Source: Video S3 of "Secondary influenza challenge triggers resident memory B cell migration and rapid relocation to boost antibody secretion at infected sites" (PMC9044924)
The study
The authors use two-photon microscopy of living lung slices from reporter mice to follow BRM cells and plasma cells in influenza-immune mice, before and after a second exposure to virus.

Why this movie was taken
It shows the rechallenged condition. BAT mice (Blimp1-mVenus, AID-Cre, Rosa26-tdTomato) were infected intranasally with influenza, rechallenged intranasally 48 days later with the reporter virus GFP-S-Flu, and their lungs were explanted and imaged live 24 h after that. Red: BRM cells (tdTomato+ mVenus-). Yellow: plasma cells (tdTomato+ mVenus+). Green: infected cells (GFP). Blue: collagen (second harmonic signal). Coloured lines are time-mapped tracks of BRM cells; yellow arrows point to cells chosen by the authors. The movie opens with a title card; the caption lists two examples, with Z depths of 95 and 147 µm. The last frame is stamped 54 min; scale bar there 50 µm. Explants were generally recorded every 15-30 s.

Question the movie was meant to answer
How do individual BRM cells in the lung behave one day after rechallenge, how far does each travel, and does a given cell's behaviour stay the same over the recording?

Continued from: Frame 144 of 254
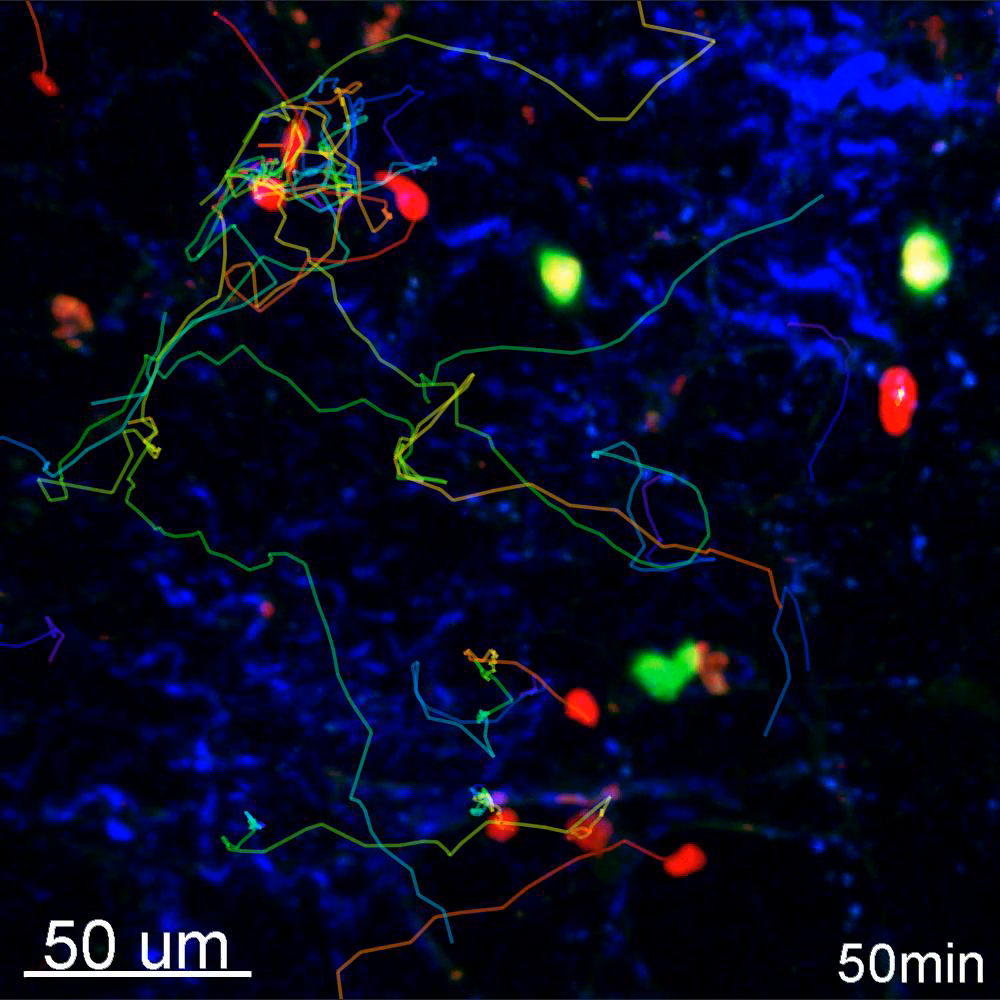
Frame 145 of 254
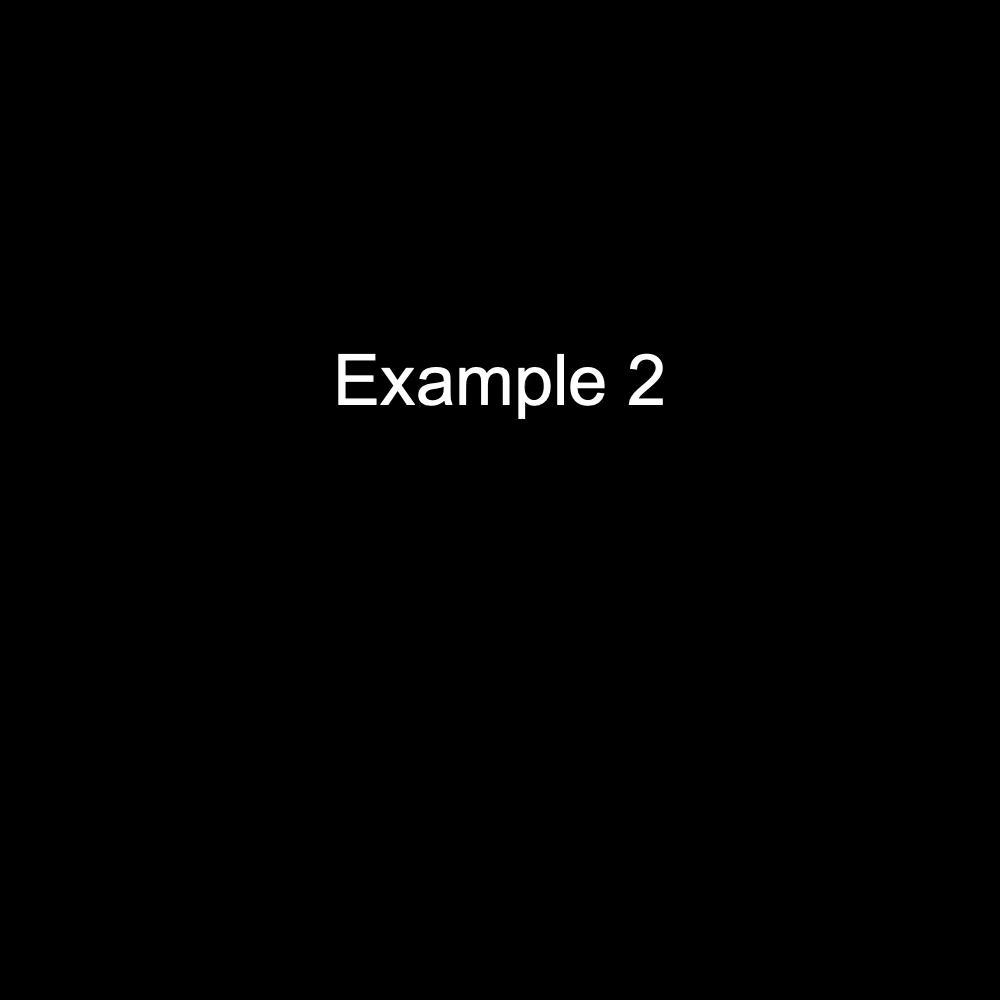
The first group of BRM cells has left view and none of the second is visible yet: this card only separates the two examples, so no cell behaviour can be read from it, and cells seen next cannot be treated as later states of those already followed.

The first example leaves a working model to test. BRM cells alternated between arrest and runs of roughly 7-25 µm/min, out of step with one another, and kept revisiting one site away from visible GFP, while putative plasma cells stayed anchored. If BRM cells around different infected cells and collagen also switch in both directions, intermittent motility is probably a broader feature of the recalled lung. A persistently fast or arrested population would instead favour local cues. Similar gathering sites would strengthen the idea of retention niches, though tissue architecture could still produce them.

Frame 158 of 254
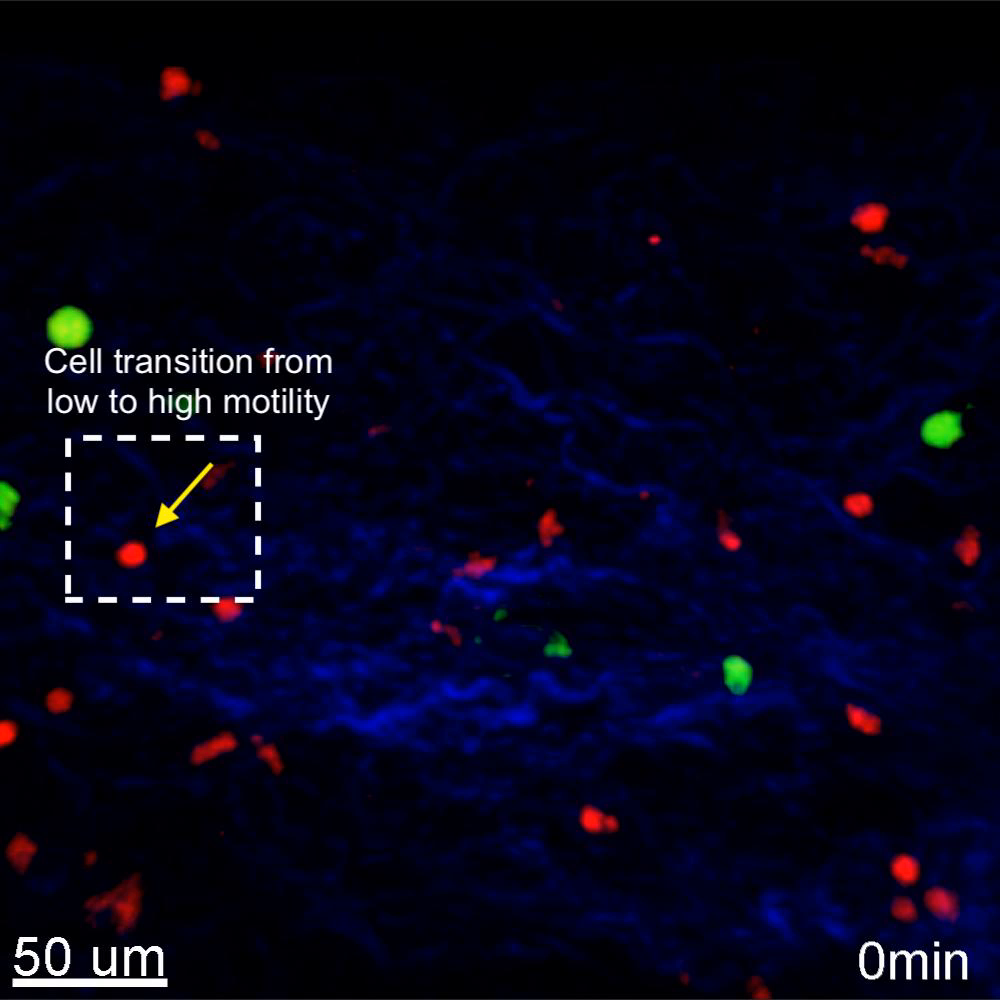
At the start of the second example, BRM cells again sit dispersed through the tissue rather than packed around the several GFP-positive, presumably infected cells. The arrowed cell is about 45 µm from the nearest clear one, and few BRM cells lie within 30 µm of any, so at 24 h infected cells have not gathered a dense B cell cuff here.

The arrowed cell is round, about 10 µm wide and without a leading edge, which fits the low-motility state the authors label. It is smaller than its counterpart in the first example, so blast-like size is probably not needed for arrest. Other BRM cells are elongated or lobed, some along collagen, and three sit close together away from visible GFP, a possible retention site to watch.

The smooth GFP-positive cells could be rounded epithelial cells or macrophages, and the small GFP pieces could be debris from dying cells. The roundest also has a yellowish tint, so a plasma cell is not excluded.

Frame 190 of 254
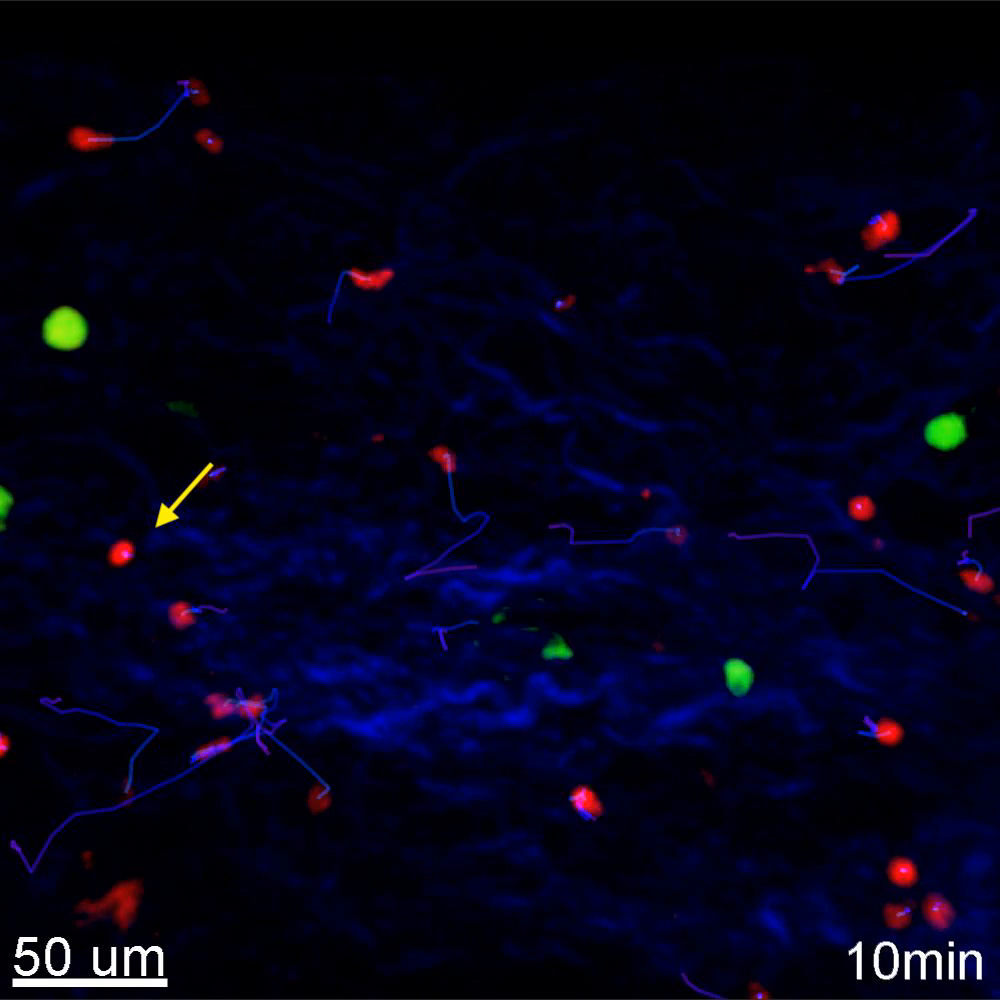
BRM cells in this second field also divide into arrested and roaming states, so the mixture is not peculiar to the first example. The arrowed cell stays round and drifts only about 3 µm in 10 min. Its nearest bright neighbour elongates, crawls about 15 µm and rounds up again, so one sits still while the other makes a short bout.

Another cell covers roughly 80 µm at about 20 µm/min to join cells milling beside collagen. Others curve, double back or leave that site, which again fits a retention cue or a septal junction with changing membership. The trio I flagged barely moves or exchanges members, so it is a static cluster instead.

Near the edge of the field, a long-stationary object yields a cell that runs about 35-40 µm within 3 min while another remains; two overlapping cells are likelier than division. Several paths carry cells away from GFP-positive cells and none accumulate on them, so strong attraction remains unsupported.

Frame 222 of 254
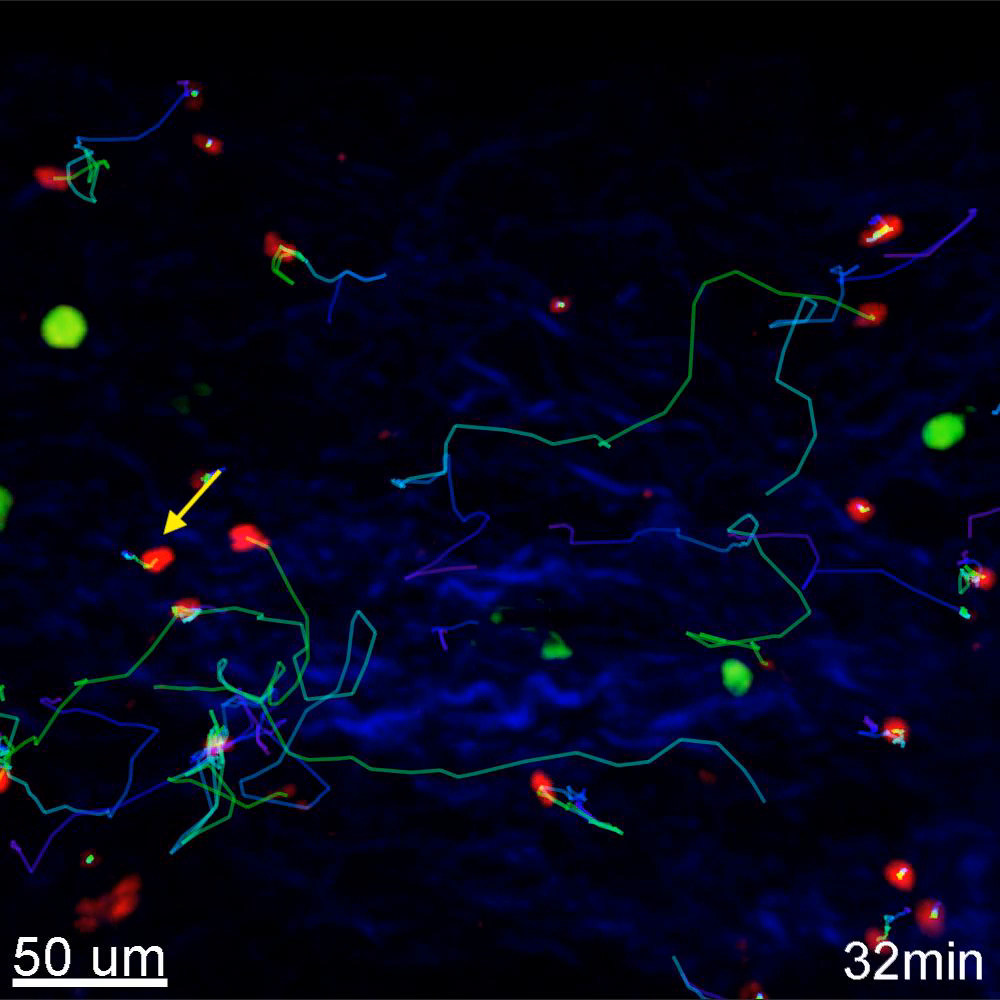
The arrowed BRM cell is leaving arrest: it stays round until about 21 min, becomes pointed by 25 min, then elongates and ends some 12 µm from its starting place. Front-rear polarity is probably forming, although the first example showed that such a start can fail.

Other cells show how far a sustained run can carry them. One covers roughly 200 µm in 14 min after a brief hesitation; another enters view and travels about 140 µm in at most 11 min, passing a GFP-positive cell at 20-25 µm and reaching the milling site. That site keeps exchanging members: one cell leaves it, passes the arrowed cell's neighbour and continues toward BRM cells at the field edge. Several others loop or retrace paths, perhaps along shared septal routes.

One dim BRM cell doubles back beside a GFP-positive cell and ends about 10 µm from its centre. This closest approach permits local inspection, but depth overlap could mimic contact, and no wider convergence follows.

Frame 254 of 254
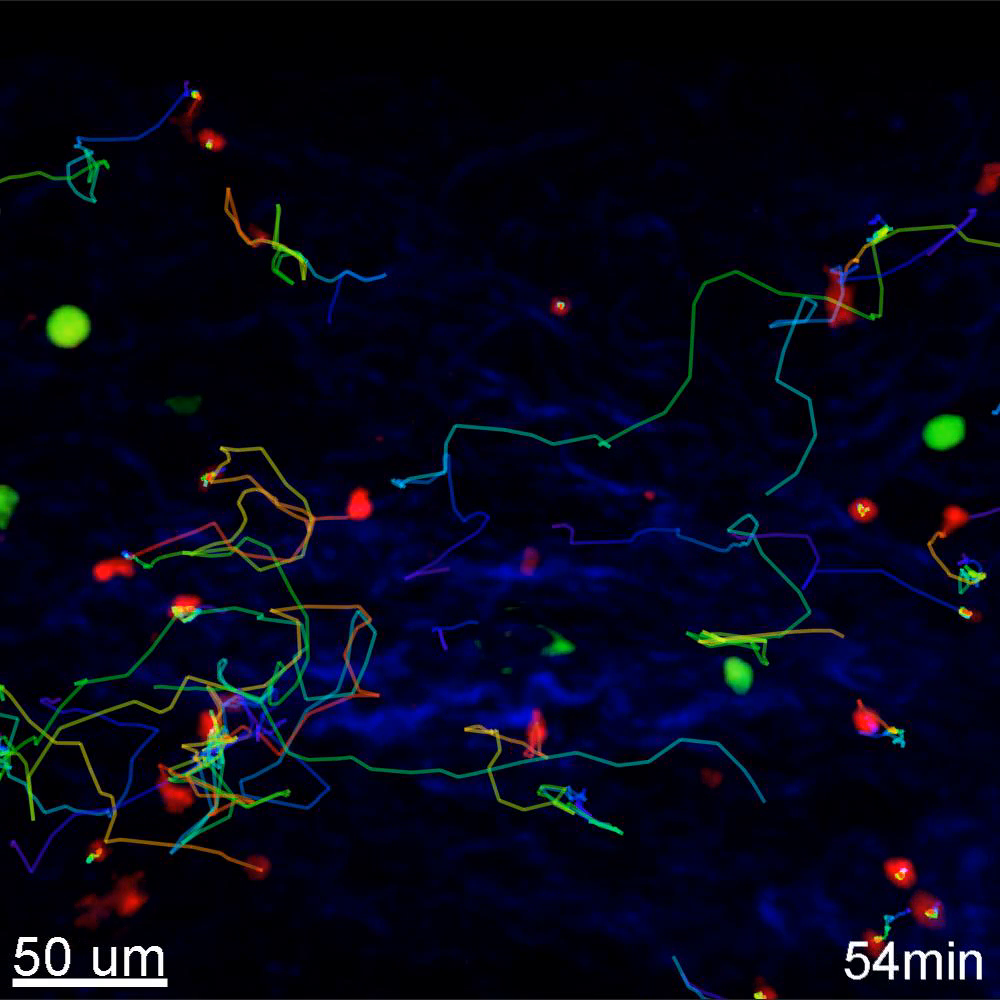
The arrowed BRM cell completes its switch from arrest to migration, so this start does not fail. It meets the bright BRM cell coming from the milling site and the two overlap at 34-35 min; the authors' arrow then follows the cell that leads away, which covers about 70 µm in 5 min (roughly 14 µm/min). Both loop roughly 40 µm away and back, overlap again at 46-49 min, then part, ending about 80 µm apart. The two overlaps make it uncertain which cell went which way, but each covers roughly 100 µm or more, and one ends within 10 µm of where the arrowed cell rested.

Other lingerers also start moving, including one that takes a hairpin route along collagen. A cell arriving from the field edge passes the milling site, repeats much of an earlier cell's loop and comes back, favouring shared septal paths, though a retention cue could add to the return. The dim cell that came closest to GFP keeps shuttling, mostly 10-25 µm from the infected cell, until about 43 min, so this BRM cell probably searches locally around it before moving off.

In the lower cluster two cells hold position while the third creeps about 15 µm in 54 min. One day after rechallenge, BRM cells therefore range from near-immobile to about 200 µm of travel, and individuals change state, probably under local cues this movie cannot identify.

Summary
In influenza-immune lung one day after rechallenge, memory B cells already in the tissue patrol by intermittent crawling, which could let them sample antigen and stromal cues before any new germinal centre forms. Cells elongate, turn, retrace paths and round up again, probably through actin-driven front-rear polarity within or along alveolar walls. In the first example, the arrowed BRM cell stays round until about 24 min, makes a false start by 26 min, then crawls about 60 µm between 29 and 35 min and later lingers to 50 min, even as another BRM cell passes it. Others run at roughly 7-25 µm/min, while two putative plasma cells stay anchored within about 2 µm. In the second example, the arrowed cell rests until about 21 min, polarizes by 25 min, overlaps another BRM cell at 34-35 min, and the cell the authors' arrow then follows runs about 70 µm at roughly 14 µm/min, while a lower cluster barely moves. In both fields, BRM cells gather and leave at sites away from visible GFP, without massing around infected cells, although one shuttles beside an infected cell from about 24 to 43 min. Local or intrinsic control is likely, but the signals are not shown.

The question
The movie answers clearly that, in these two chosen fields, BRM behaviour is mixed and not fixed. Frames 97, 115 and 144 show one cell arrested, moving, then lingering; frames 158, 190, 222 and 254 show a second low-to-high switch, although two overlaps with a neighbour make its final identity uncertain. Distance is answered partly: cells range from a few micrometres to about 200 µm in 14 min (frame 222), but projection hides depth and some cells leave view, so paths are minimum estimates. Whether rechallenge enhances migration cannot be judged from this movie alone. In the authors' companion recording of unchallenged lung, most BRM cells that can be followed stay within about 25 µm over nearly 50 min, with a few longer paths, which fits their claim; but the fields were selected, so neither the size of the effect nor the frequency of switching is settled.

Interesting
BRM cells revisit particular sites and reuse routes away from GFP (frames 115, 144, 254), and the first site exchanges members without emptying (frame 97). This could mean a chemokine or antigen niche, or merely a junction of septa. I am moderately confident in the pattern and unsure of the cause; staining the imaged slice for stroma, CXCR3 ligands, CXCL13 and viral antigen, then blocking candidate receptors, would test it.

BRM cells mostly pass GFP-positive cells at 20-25 µm, but one shuttles mostly 10-25 µm from one for almost 20 min (frames 222, 254). In the second field, BRM cells lie within 30 µm of GFP no more often than random points would; in the first they do so about twice as often, with few cells contributing. Other work finds CXCR3-dependent accumulation in infected foci (PMC11044945), so attraction may act over whole foci or over longer times than these fields show, or most cells may lack the right specificity. Confidence is low to moderate; three-dimensional distance analysis against randomized paths, with virus-specific probes, would test it.

The putative plasma cells never relocate while BRM cells move around them (frames 60, 115), suggesting adhesive retention after differentiation. Confidence is low, since there are two cells and GFP overlaps mVenus; the authors' companion movie of migrating plasma cells is labelled a rare example, which fits. Spectral unmixing, more cells and blockade of integrins or CXCR4 would test it.

